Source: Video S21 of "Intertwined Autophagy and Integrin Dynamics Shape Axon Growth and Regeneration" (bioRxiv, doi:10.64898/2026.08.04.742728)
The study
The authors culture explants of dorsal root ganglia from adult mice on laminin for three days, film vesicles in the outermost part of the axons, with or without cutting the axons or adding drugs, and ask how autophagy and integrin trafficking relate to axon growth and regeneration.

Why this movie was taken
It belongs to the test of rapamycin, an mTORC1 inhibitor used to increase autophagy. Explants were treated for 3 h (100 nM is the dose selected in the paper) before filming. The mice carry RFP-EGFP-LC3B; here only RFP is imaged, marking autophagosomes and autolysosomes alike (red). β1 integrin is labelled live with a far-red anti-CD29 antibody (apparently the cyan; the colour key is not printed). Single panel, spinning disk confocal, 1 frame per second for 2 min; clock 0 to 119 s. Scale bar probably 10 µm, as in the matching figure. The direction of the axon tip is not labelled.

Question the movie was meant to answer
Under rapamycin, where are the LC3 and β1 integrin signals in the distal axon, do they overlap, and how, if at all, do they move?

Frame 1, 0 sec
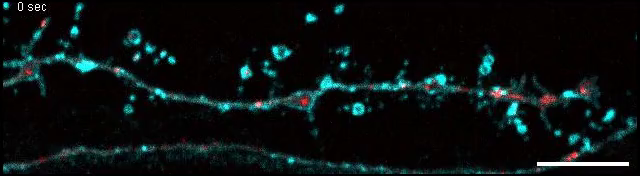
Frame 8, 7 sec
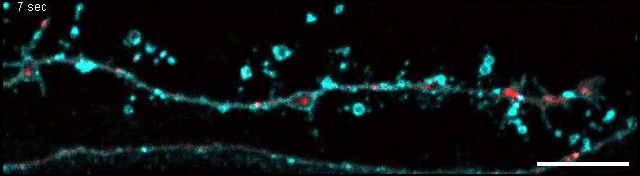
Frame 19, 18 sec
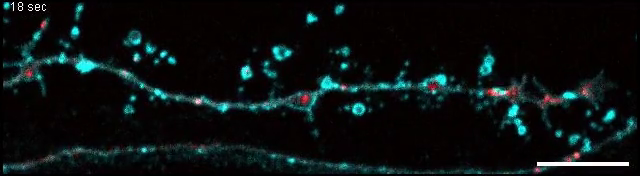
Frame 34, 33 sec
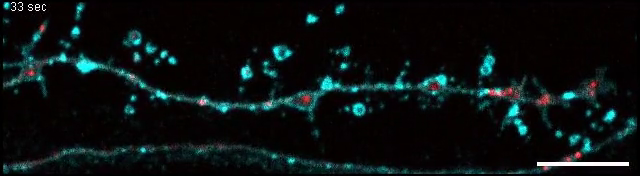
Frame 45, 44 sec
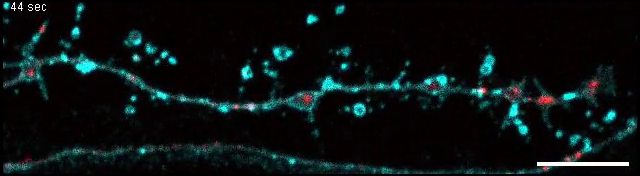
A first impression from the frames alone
One LC3 carrier apparently keeps a β1 integrin signal through runs, a reversal and long pauses. Seen: a spot with both signals sits still, runs about 6.5 µm away from the fan (7-13 s), reverses about 5.5 µm (33-43 s), runs back out about 10 µm (44-56 s), waits, and later reaches the far LC3 body by 111 s. Integrin stays superimposed while parked integrin patches are passed. Known: mid-axon autophagosomes and new endosomes often travel separately. Inference: this could be an amphisome or autolysosome carrying surface-derived, antibody-tagged integrin, or a signalling-type endosome hitchhiking on an autophagosome. It is the strongest case here for integrin entering the autophagic route, but identity across crossings at 39-41 s and 74-75 s is inferred, and it is one carrier without a control.

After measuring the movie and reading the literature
Integrin rides an autophagy vesicle, already in Figure 10A
One autophagy vesicle in a sensory axon carries a surface-integrin label through stops, a reversal and long runs; the signal is real, but the authors already trace this same vesicle with arrows in their figure.

Limits first: this is one carrier, 1 of 4 moving LC3 tracks measured on one rapamycin-treated axon. No antibody control or endosomal marker is available, so what the carrier is cannot be tested here.

Adult sensory axons carried RFP-LC3 (red) and a live antibody against β1 integrin (cyan). The first reader saw one spot keep both signals through stops and a reversal. That is correct up to 57 s. Straightened along the shaft, it pauses, runs 5.8 µm away from the tip, parks for 20 s, returns 5.3 µm and runs 10.8 µm away again. Its β1 excess averages 53 grey levels; the same path shifted in time never exceeds 8.6. Parked patches do not explain it.

Red light leaking into the far-red channel was the serious rival. Nine of nine linked LC3 tracks nearer the tip have lower β1 (medians 14-38 against 60), though only one is equally bright. At matched LC3 above 100 the carrier has about twice the β1 of tip spots; at LC3 80-100 it hardly differs, 27 against 22. β1 is also low in several running frames. Some leakage may therefore contribute. Against leakage as the whole cause, β1 sits about a pixel ahead of LC3 in either direction of travel and is centred at rest. That fits sequential exposure of the two channels (inference). The three other shaft tracks do not exceed their nulls when clear of the carrier.

From 64 s the carrier meets a resident double-positive spot. They move together and separate by 75 s while a third spot passes. The branch that reaches the far LC3 body by 111 s carries weaker, interrupted β1. Whether it is the original carrier is inferred.

An amphisome or autolysosome holding endocytosed integrin is the ordinary reading; a tethered endosome is not excluded. The labelling antibody itself blocks integrin.

None of this is new relative to the paper. Figure 10A marks the tip and follows this carrier with pink arrows, reversal included. Figure 10F and Table S9 report the LC3-colocalised share in the retrograde class rising from 17.33 to 51.75% with rapamycin, and Figure 2I covers untreated axons. The reader's 'one carrier without a control' holds for the movie, not the study. Video S3 shows a double-positive spot at a growth-cone neck.

The nearest earlier work opened is TrkB on moving axonal LC3 carriers (PMC5385568; PMC6884526). Integrin as cargo is the preprint's own claim. Only the brief encounter is undiscussed, and it is a single event in which no exchange was measured.

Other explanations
Integrin endosome tethered to or hitchhiking on an LC3 organelle: about 20-25%. Not excluded; a fixed-order pair would have to turn round at each reversal, so sequential exposure explains the offset more simply (inference).
RFP bleed-through or video compression as the whole cause: about 6%. Most LC3 spots show a small β1 excess (tip median 23% of LC3, carrier 48%), so some leakage is possible and part of the carrier's signal may be leakage.
Chance overlap with parked patches: under 1% to 57 s.
Fluid-phase antibody uptake or Fc effect: not testable; no isotype control found. The authors state that the antibody blocks integrin and modestly alters autophagic dynamics.

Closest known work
Source preprint 10.64898/2026.08.04.742728 (opened): the same carrier, arrowed; nothing about the co-transport itself is left as new.
PMC5385568 (opened, passages): nearest earlier work. TrkB/LC3 and AP-2/LC3 co-trafficking in axons. Same: a surface receptor on a moving LC3 organelle. Differs: TrkB, cortico-hippocampal neurons, with mechanism.
PMC6884526 (opened, passages): TrkB amphisomes (LC3+, RAB7+) move retrogradely and stop at boutons. Differs: receptor, neuron type, markers shown.
PMC4987411, PMC5702059 (abstract openings only): axonal integrins and Rab11 carriers; no LC3 in the part seen.
No earlier paper showing β1 integrin on moving axonal LC3 vesicles appeared in six searches.

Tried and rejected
Line-profile β1/LC3 ratios were similar for the carrier (0.45), leader (0.40) and later tracks (0.43-0.52), which raised crosstalk; two-dimensional spots, brightness matching and linked tracks separated the carrier only at LC3 above 100.
The leader's β1 near the carrier was not counted: alone, it is within its null.
β1 loss at 58-62 s was not taken as real: bright parked patch.
Transfer at the encounter could not be shown.
A threshold count in Video S3 was uninformative because membrane background counts as β1.

